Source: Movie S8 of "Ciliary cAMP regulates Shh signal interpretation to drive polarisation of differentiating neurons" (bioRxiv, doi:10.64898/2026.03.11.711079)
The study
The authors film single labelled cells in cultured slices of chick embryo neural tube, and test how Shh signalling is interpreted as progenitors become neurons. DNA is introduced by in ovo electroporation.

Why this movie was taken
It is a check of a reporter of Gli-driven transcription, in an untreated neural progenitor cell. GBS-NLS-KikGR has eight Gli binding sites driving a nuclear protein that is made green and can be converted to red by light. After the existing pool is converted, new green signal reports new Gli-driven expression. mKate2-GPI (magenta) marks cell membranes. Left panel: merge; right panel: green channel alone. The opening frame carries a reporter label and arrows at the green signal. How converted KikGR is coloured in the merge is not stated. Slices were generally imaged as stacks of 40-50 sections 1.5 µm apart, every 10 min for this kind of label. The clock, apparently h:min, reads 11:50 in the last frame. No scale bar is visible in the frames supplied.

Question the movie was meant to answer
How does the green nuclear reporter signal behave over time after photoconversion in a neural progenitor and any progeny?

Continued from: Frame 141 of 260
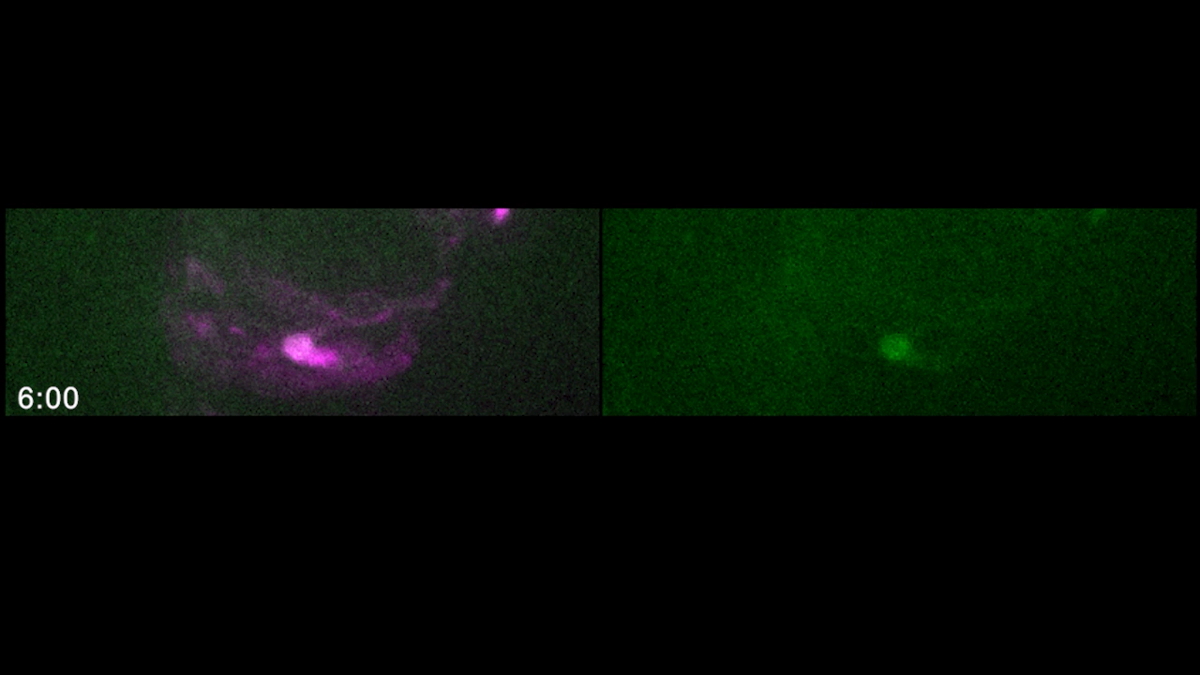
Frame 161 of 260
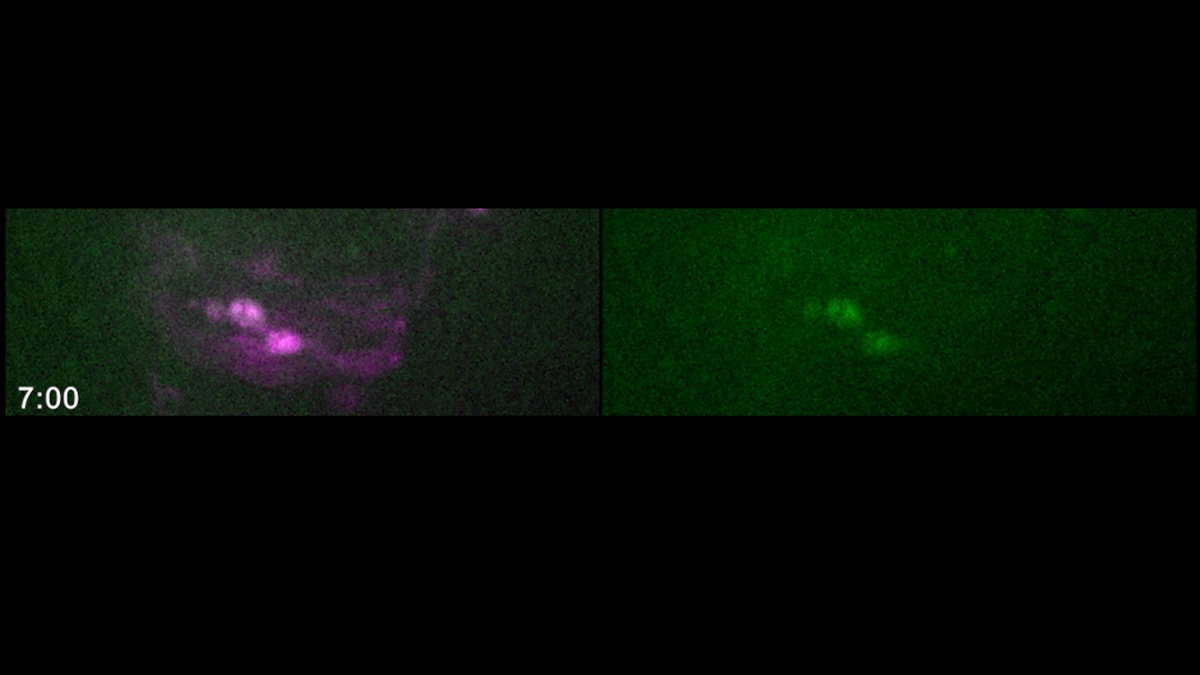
Both daughters now contain newly made KikGR, so the sister's Gli-driven expression was delayed rather than absent. Unconverted signal over the sister at 6:00 and 6:20 was too close to its bright neighbour to assign, but by 7:00 a gap separates the nuclei and each has its own signal. Blur can no longer explain it, and bleed-through is unlikely because this nucleus was equally bright in the merge earlier without it. The sister's signal trails by roughly two hours and remains weaker, as would follow from a later Gli response or fewer reporter plasmids. The first daughter looks paler in the merge, consistent with new KikGR forming a growing share of its reporter; its dark gaps are probably nucleoli.

The nuclei stay together until 6:30, then the first daughter moves more than one nuclear length farther from the presumed apical edge, while its sister follows more slowly.

A small unconverted spot ahead of them, faint at 6:20 and clearer at 7:00, may be another cell's nucleus crossing the imaged depth.

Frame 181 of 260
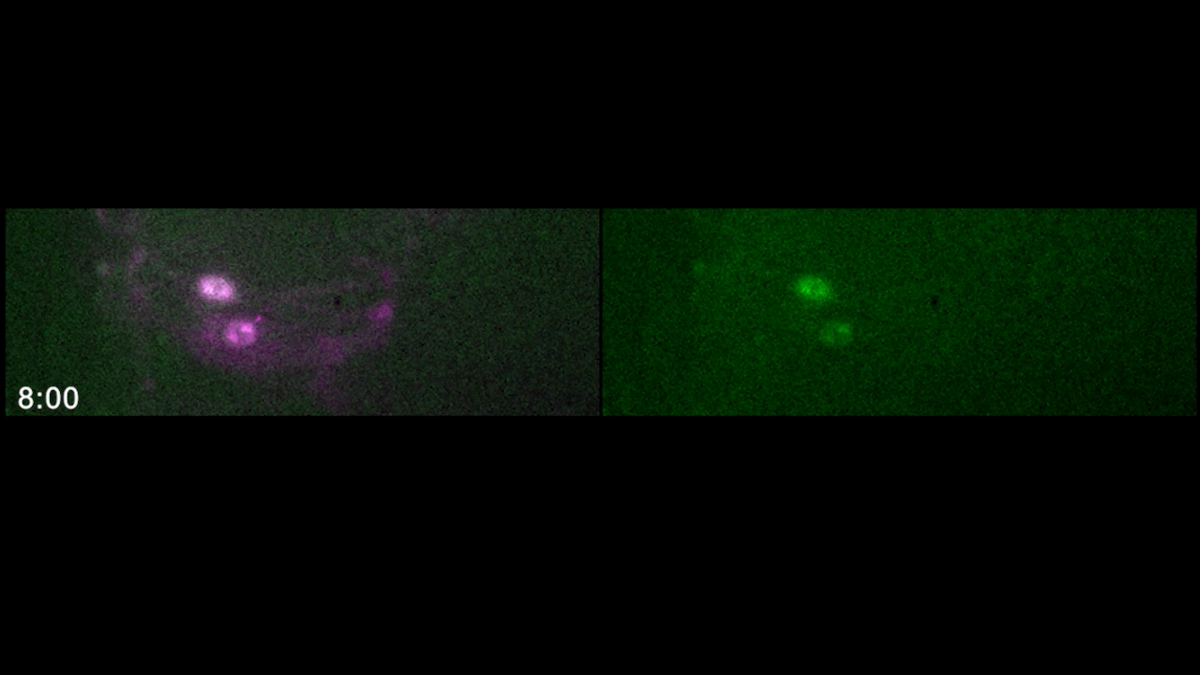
The sister daughter catches up in position and, briefly, in reporter signal, so Gli-driven expression has now clearly occurred in both cells. Its nucleus moves more than one nuclear length away from the presumed apical edge between 7:00 and 7:50, drawing level with the first; because the tissue drifts the same way, its own retreat is about one length. The first nucleus only keeps up with that drift, or loses a little ground, until a short step at 8:00. The sister also rounds up, perhaps because it has left a more confined stretch of epithelium.

Both nuclei brighten in the unconverted channel, and by 7:50 the sister nearly matches the first daughter and looks paler in the merge, as expected when new protein joins a fixed converted pool. That supports a delayed response over a permanently absent one. At 8:00 the sister's unconverted signal drops by over a third and its merge signal by less. A stable protein cannot vanish in ten minutes, so a change in depth or orientation is likelier than Gli shutting off, and the exact match at 7:50 should not be pressed. Both nuclei have bright patches separated by darker areas, probably nucleoli.

The small unconverted spot ahead of them is gone by 7:20; another lies farther away, so a link is uncertain. Bright membrane-coloured puncta near the sister could be vesicles or debris.

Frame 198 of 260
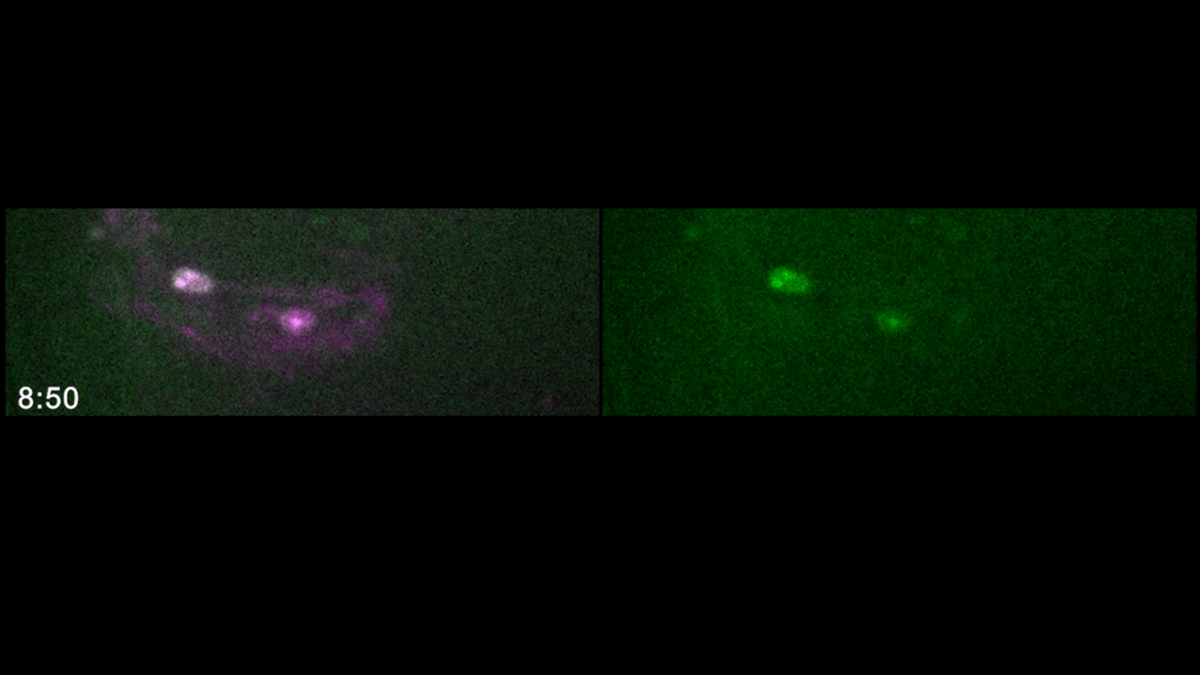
The two daughters now part, the first continuing away from the presumed apical edge while its sister reverses toward it. The first nucleus retreats in short steps until about 8:30, elongates, then nearly stalls. The sister wavers until 8:30, then travels about two nuclear lengths apically by 8:50. The apical edge hardly moves over this time and the nuclei go in opposite directions, so shared tissue drift cannot explain the separation. The sister's return could be early apical interkinetic migration or displacement by crowded neighbours. It does not yet show whether either daughter will divide again or become a neuron. Membrane-labelled puncta and a faint strand lie behind the sister, perhaps its basal process.

The first daughter's unconverted KikGR rises by about a quarter, so it is still adding new reporter. The sister stays dimmer in that channel. Its signal dips at 8:30, while its merge signal stays strong, and recovers by 8:50; a stable protein cannot do that, so the dip is probably optical, with depth dimming the unconverted channel more. The longer-lasting gap between the sisters fits later or weaker Gli-driven expression, though unequal plasmid inheritance or depth could also contribute.

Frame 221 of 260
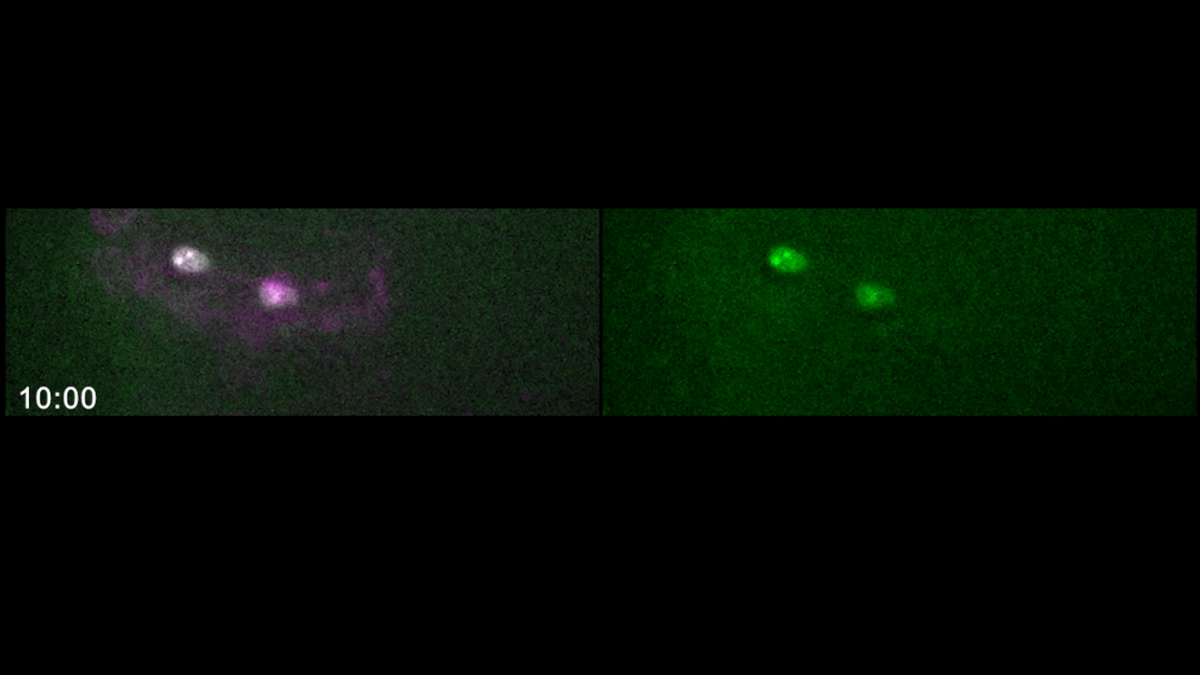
The sister daughter stops its apical run, and both daughters strengthen their reporter output while the first holds position. The sister drifts back about one nuclear length from the presumed apical edge between 9:00 and 9:40, then slips slightly toward that edge by 10:00. The first nucleus wavers without net progress along this axis, so the sister's retreat is mostly its own, whereas both nuclei's sideways shift looks like shared tissue movement. The reversal weakens my suggestion of early apical interkinetic migration; crowding or passive jostling fits better, and in zebrafish retina nuclear movement away from mitosis is largely stochastic (PMC2791877). Neither nucleus shows signs of mitosis, and neuronal fate remains unresolved.

Unconverted KikGR in the first daughter rises by more than a third between 9:00 and 10:00. The sister's, dim until 9:10, is clearer from 9:20 and brightest at 9:50-10:00. Both rise relative to the nearly constant converted signal, consistent with continued Gli-driven expression, though better focus may help the sister. It still looks less pale in the merge than the first daughter, suggesting a smaller share of new reporter. Because daughters should start with similar converted pools, this contrast supports weaker or later output and is harder to blame on depth alone.

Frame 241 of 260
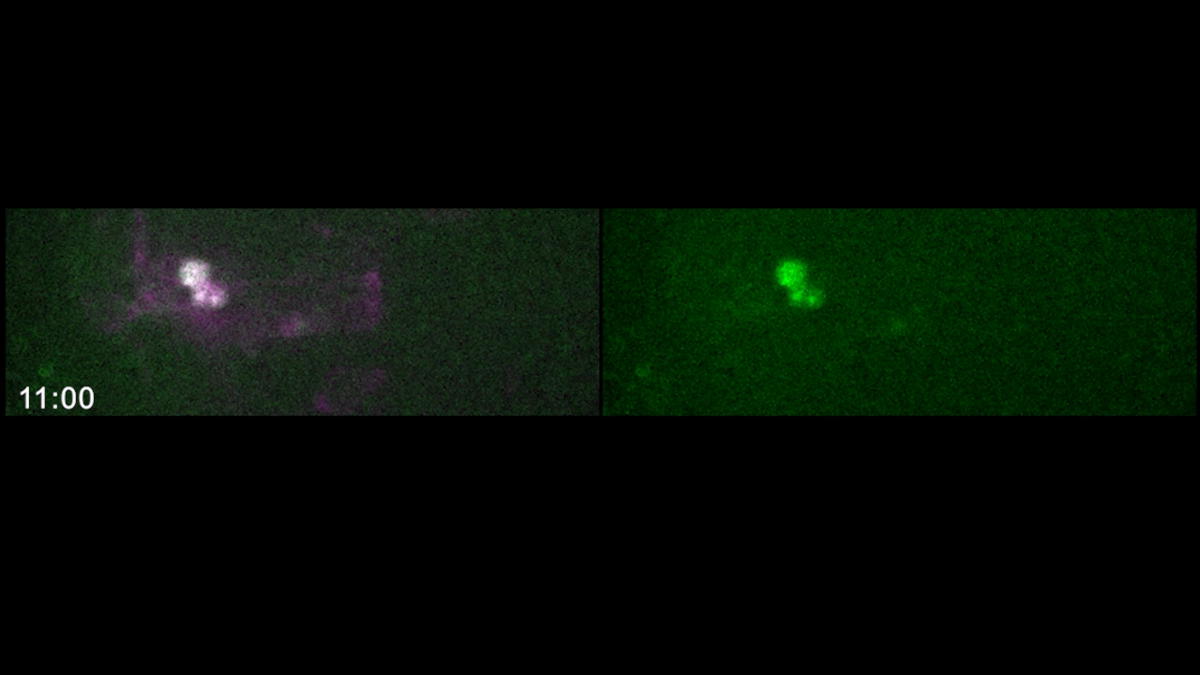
The sister daughter rejoins the first far from the presumed apical edge, and both go on accumulating newly made KikGR. The sister's nucleus retreats about two nuclear lengths, slowly until 10:30 and then more than one length by 10:50, stopping against the first nucleus. The first only wavers and rounds up, and the membranes at the edge hardly move, so drift cannot explain this. Such a burst looks more like active nuclear transport than the passive jostling I favoured last time, though a push from neighbours remains possible.

An mKate2-GPI strand spans the gap from 10:20, perhaps one daughter's process along which the sister's nucleus moves; overlap with another cell is possible. The sister's lobed, patchy look at 11:00 probably reflects nucleoli or a different depth, not division.

Unconverted KikGR climbs further in the first daughter, and in the sister from 10:20 until it touches the first. At 11:00 the sister is dimmer in both channels, as a change of depth would produce. It becomes paler in the merge but still less so than the first, consistent with continued, weaker or later Gli-driven expression. Neuronal fate remains unresolved.

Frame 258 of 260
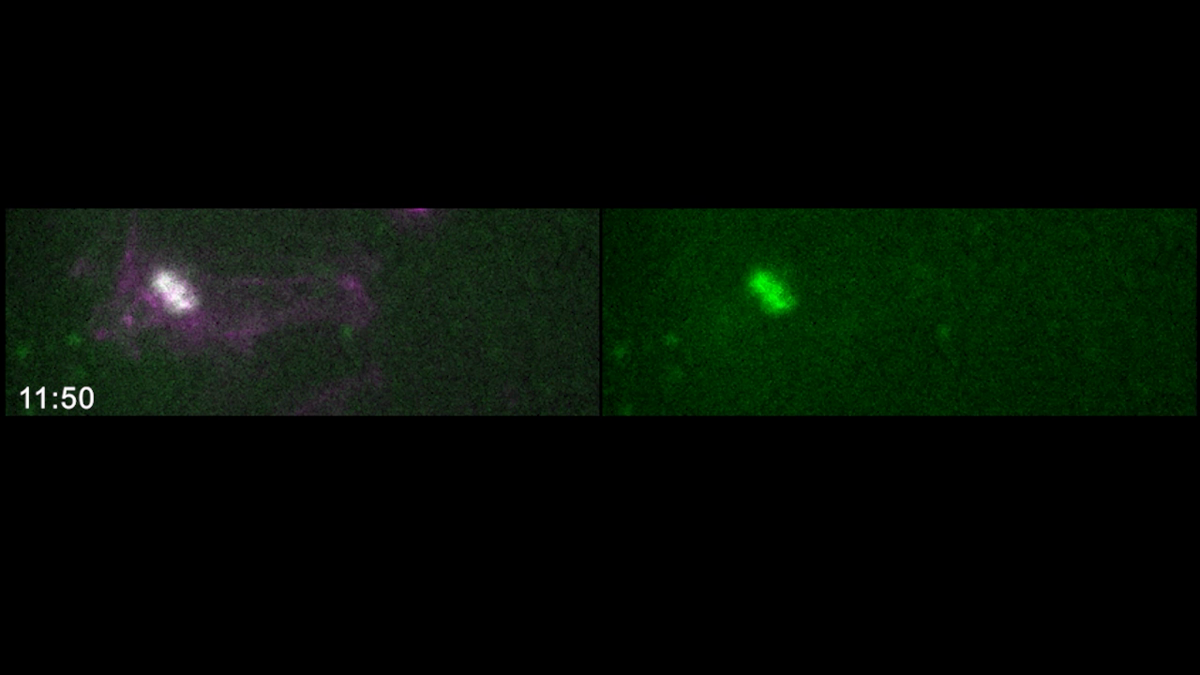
Both daughters keep newly made KikGR to the end of the interval, so reporter has accumulated again after the reset and division. The first daughter's unconverted signal still edges upward, by about a tenth, and the sister's share of new reporter also grows slightly until the nuclei overlap. Gli-driven output has therefore probably persisted to near the end, although late maturation of protein already made could give so small a rise. The sister looks patchier and less pale in the merge than the first daughter until about 11:30, consistent with its later or weaker output, and then becomes hard to separate from it.

The nuclei stay far from the presumed apical edge, part by 11:20, touch, part again and overlap at 11:50; their elongated joint outline is overlap rather than fusion. Both end nearly one nuclear length farther along, while membranes at the edge shift by much less, so drift explains only a small part of this.

Thin mKate2-GPI strands still run toward that edge. If they belong to these daughters, they have not detached apically as differentiating neurons do, but ownership and fate remain unresolved. Without a Shh-blocked control, the signal reports Gli activity, not its dependence on Shh.

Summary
Shh, received at the primary cilium, shifts Gli proteins toward activators. Gli binding to GBS-NLS-KikGR drives a stable nuclear reporter, and photoconversion separates old protein from new. The progenitor began with abundant unconverted reporter in both opening stills, so it had already had Gli-driven transcription. By 0:00 that pool had fallen to background while a filled nucleus appeared in the merge, best explained by converted KikGR. The nucleus stepped back, then advanced until 0:30. From 0:40 its signal dispersed to about a quarter, then returned in two bodies, bridged at 2:10–2:20 and separate at 2:30: most likely mitosis, although no definite metaphase figure was seen. One daughter showed new reporter from about 3:30, distinct by 4:10, and it rose through most of the movie. Its sister followed roughly two hours later, assignable by 7:00, and also rose. Both nuclei ended far from the presumed apical edge, even allowing for tissue drift toward the same side. The sister reversed toward that edge at 8:30–8:50, then rejoined the first by 10:50. Neuronal fate was not established.

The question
The movie answers this clearly in outline and partly in detail. The unconverted signal drops to background at conversion (frame 21), not before, and stays near it through the probable division (frames 35–88). It then builds in one daughter (a trace at frame 91, distinct by frames 101–105, about eight times the 4:10 level by 11:30) and later in the sister (frame 161 onward). The continuing rise against a nearly constant converted signal argues for sustained production rather than one burst, although depth and display affect brightness and short dips are optical. Display settings changed at conversion, so recovery to the original level cannot be judged. In the same study's movie of a neuron extending an axon (Movie S9), no comparable new signal appears over a similar time, so recovery is not automatic. Absence of early signal does not prove Gli inactivity. With one cell and no Shh-blocked control, dependence on Shh is untested.

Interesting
1. The sisters differ in the timing or strength of new reporter. In mouse neuroepithelium sister cells usually respond to Shh asynchronously (PMC3491994), and older-centriole inheritance is a proposed cause, but unequal plasmid inheritance is possible. I am confident of the difference, not its cause. Label the older centriole and cilia, and add a constitutive reporter on the same plasmid.

2. New reporter becomes distinct only about an hour and a half after two nuclei re-form. In earlier work in chick neural tube, a GBS-GFP reporter dipped in the progeny of mitotic cells and then recovered (PMC7252506). Cilium loss and mitotic silencing could pause Gli output, but maturation delay and detection limits could also explain the gap. Confidence is low. Convert cells at known cell-cycle stages and image nascent reporter RNA alongside a cilium marker.

3. The daughters' nuclei migrate independently, and the sister reverses then rejoins the first. Much of their early common retreat is tissue drift, but the later opposite movements are not. They could reflect motor-driven transport or stochastic movement and crowding, as seen in zebrafish retina (PMC2791877). I am confident of the relative motion, less so of active transport. Track nuclei in three dimensions against unlabelled neighbours, and acutely inhibit dynein or myosin.

